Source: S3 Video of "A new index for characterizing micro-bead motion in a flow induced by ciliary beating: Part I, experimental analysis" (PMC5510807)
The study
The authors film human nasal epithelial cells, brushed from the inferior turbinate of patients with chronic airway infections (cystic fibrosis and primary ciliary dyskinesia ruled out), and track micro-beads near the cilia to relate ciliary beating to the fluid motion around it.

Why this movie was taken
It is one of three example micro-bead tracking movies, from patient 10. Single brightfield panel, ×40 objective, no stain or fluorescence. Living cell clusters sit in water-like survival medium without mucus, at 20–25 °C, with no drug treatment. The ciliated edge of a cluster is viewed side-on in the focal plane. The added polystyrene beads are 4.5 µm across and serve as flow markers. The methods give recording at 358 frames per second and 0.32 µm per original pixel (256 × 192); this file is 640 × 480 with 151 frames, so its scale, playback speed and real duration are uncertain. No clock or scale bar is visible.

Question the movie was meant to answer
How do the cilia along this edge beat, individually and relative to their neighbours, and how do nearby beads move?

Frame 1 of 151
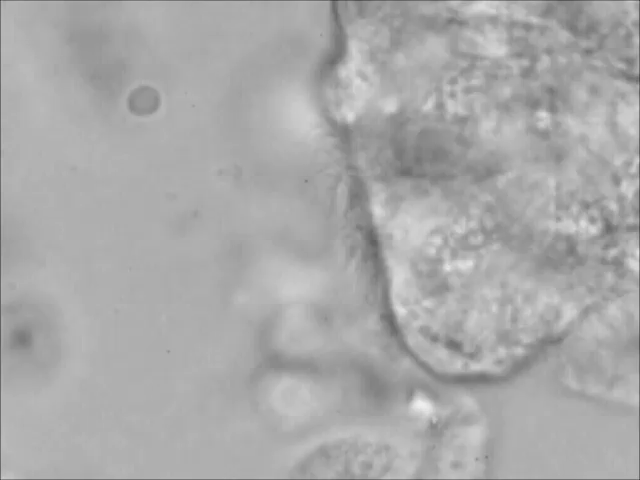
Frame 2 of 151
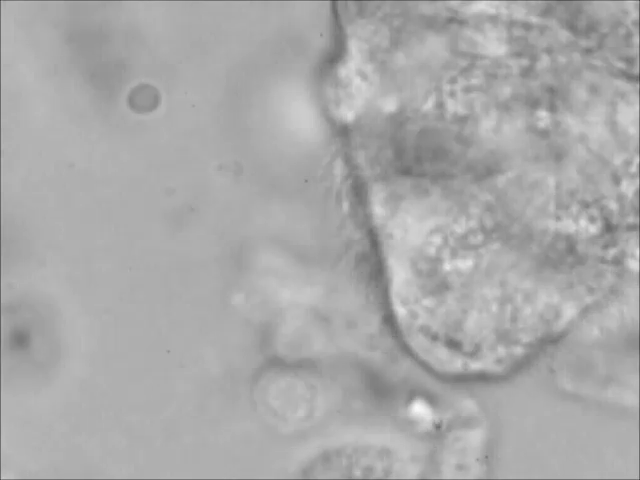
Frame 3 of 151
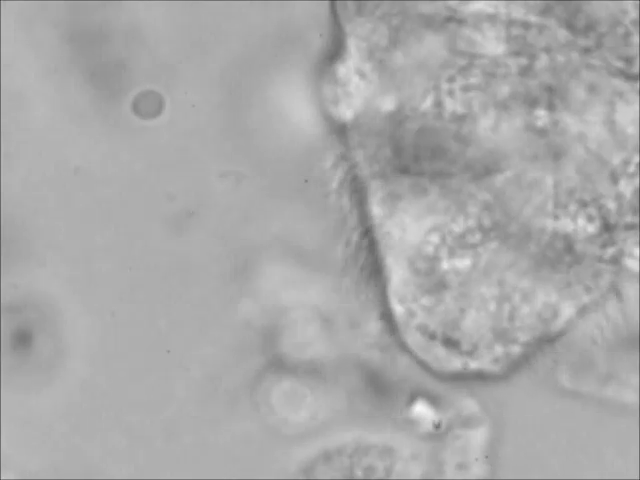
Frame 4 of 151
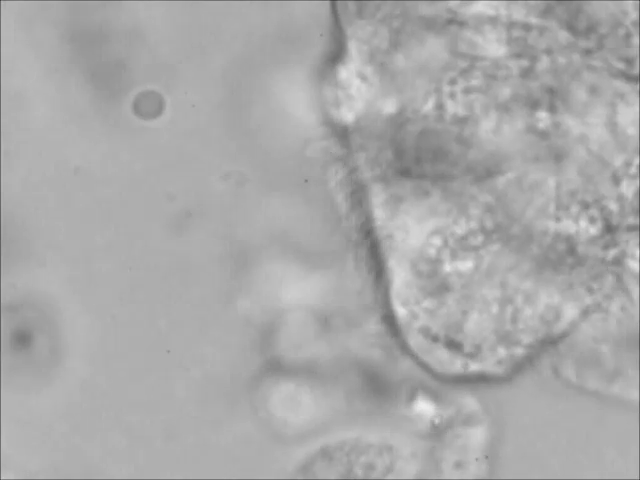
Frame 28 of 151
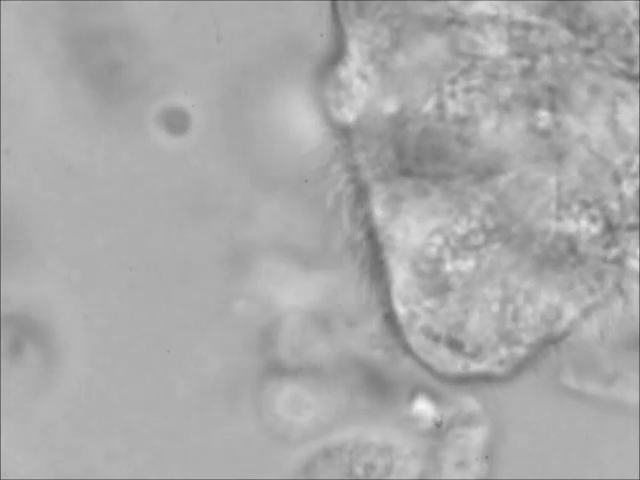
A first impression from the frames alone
Three ciliary patches on one cluster keep different apparent rhythms. Seen: tipward cilia repeat about every 2.9 frames, far-side shafts about every 3.5, and those below the bulge less regularly at about 3.7. Posture combinations keep changing: the patches differ in frames 3-4 and 104 and both stand out in frame 28. Established: nearby cilia can synchronise through fluid coupling. Inference: a single shared frequency would give a single apparent period even if aliased, so the patches are not phase locked although fluid pulsation reaches tens of microns. One cluster-wide beat frequency would hide this. Cell-to-cell differences, damage from brushing or disease-related variation could explain it. The irregular patch is the least certain.

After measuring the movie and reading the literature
Neighbouring airway cilia patches beat at different rates
In one film of one clump of human nasal cells, at least three ciliated areas beat at different steady rates, while a faster rhythm, probably set mostly by bodies beside the clump, shakes all of it.

Limits first. This is one cluster in one movie. After motion removal, S2 does not repeat the result and S1 does (1 of 2 movies). One of eight edge bins shows nothing beyond rocking, and two more do not hold in both halves.

What holds is narrower than the first reading. The reader's periods of 2.9, 3.5 and 3.7 frames are right as numbers: spectra peak at 0.342, 0.285 and 0.27 cycles per frame in separate territories. But 0.342 is the rocking of the whole cluster, shared by defocused bodies at lower left that move further and in near antiphase. At the tip it is probably mostly that motion, although cilia beating at the same rate there are not excluded.

With rigid motion removed and the 0.342 signal regressed out, 7 of 8 edge bins exceed every one of 300 shuffles and 5 of 8 also repeat in both halves. Two bins sit at 0.27, two at 0.181, and one, weakly, at 0.164. The far side holds 0.285. So three ciliated areas have secure separate rates. The intermediate 0.245 and the slowest 0.149 do not pass, and the finest texture band did not confirm 0.181 or 0.245.

One clock cannot turn a single frequency into several, and harmonics of the rocking do not supply the set. The areas at 0.27 and 0.181 would slip about 13 cycles during the film, so they cannot be phase locked. Phase was not measured pairwise. True rates in hertz rest on an assumed twelve-fold thinning that fits S2 but not the S1 frame count, and the alias order is unproven.

Why the rates differ is untested: cell-to-cell variation, brushing damage and infection are all open. No cell borders are visible, so one rate per cell is only inferred from patch size.

The paper itself calls this edge miscoordinated with no measurable wavelength, but reports one CBF per edge and lists 6.7 Hz and 10.4 um for patient 10. Figures 2-4 and 7-10 show no patch rates. Its companion assumes exact synchronisation and says Part I supports that at the edge scale, which this film does not.

Frequency patches matching single cells, with synchrony lost by about 20 um, are established in the zebrafish nose, and finite coordination lengths and frequency spread in human airway cultures. This is a sound but ordinary example in a human edge-on view. Its use is as a warning that one CBF per edge can hide several rhythms, and that cluster rocking can pass for ciliary beating.

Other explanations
1. One shared frequency aliased: one clock gives one apparent value. Harmonics of 0.342 fold to 0.317, 0.025, 0.367, 0.29; only the fifth is near 0.285, and it would need to dominate without lower ones. Likelihood 0.02.
2. Uneven or duplicated frames: would disturb all regions alike, yet 0.342 and 0.215 stay narrow and no duplicate frame is seen. Timestamps were not available. Likelihood 0.03.
3. Rocking creates the rhythms: largely true at the tip (1 of the reader's 3 patches), false for 0.27, 0.181 and 0.285, which survive its removal. In-focus tip cilia also beating at 0.342 are not excluded (0.35).
4. Depth overlap: the haze and lower bodies are defocused, and the far-side region includes a defocused cell, though folded frames show in-focus shafts there. That the far-side rhythm comes partly from another body: 0.3.
5. Frequency drifting in time rather than differing in space: some drift exists (0.188 to 0.172), but it is smaller than the 0.27 to 0.181 gap. Likelihood 0.05.
6. Brushing damage, infection or disease as cause: not testable here.

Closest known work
Nearest: PMC9940908 (passages read), larval zebrafish nose: CBF is heterogeneous in stable patches, cilia of a single cell match their patch, global synchrony is ruled out and coherence falls by about 20 um. Same phenomenon; differs in species, living tissue and top view. What is left as new: patch values for one edge-on human nasal cluster, with cluster rocking separated out.
PMC6467870 (passages read): human airway cultures, CBF distributions and a finite coordination length, shorter without mucus; population statistics, not an edge.
PMC10394421 (passages read): pixel CBF maps and distributions in human airway cultures; no edge-on patches.
PMC5799192 (passages read): human bronchial cultures; cilia of one cell share a frequency; CBF map in its supplement not viewed.
PMC3562218 (passages read): earlier scoring of nasal edges by an overlapping method; no patch rates in the passages read.
PMC5510810 (passages read): companion model assuming exact synchrony.

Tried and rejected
The first registration failed on a function argument and was replaced. My earlier claim that both other movies repeat the finding was dropped after motion registration and half-movie checks: S2 gives 2 stable bins of 9, one rate. The earlier stepwise series 0.27, 0.245, 0.18, 0.15 was cut to 0.27 and 0.181, because 0.245 and 0.149 failed a test and 0.164 is thin. The 1-3 px texture band was too weak; choosing 3-8 px was made after seeing that, so it is not independent. Phase folding was clear on the far side, ambiguous at the tip. The bead's oscillation near 0.338 was not relied on: the tracker may have drifted. 0.342 as twice 0.171 was rejected because 0.342 is steady and its line narrow, while the edge holds 0.181 with its own 0.364 harmonic. An injected 0.23 signal was recovered at 0.23.

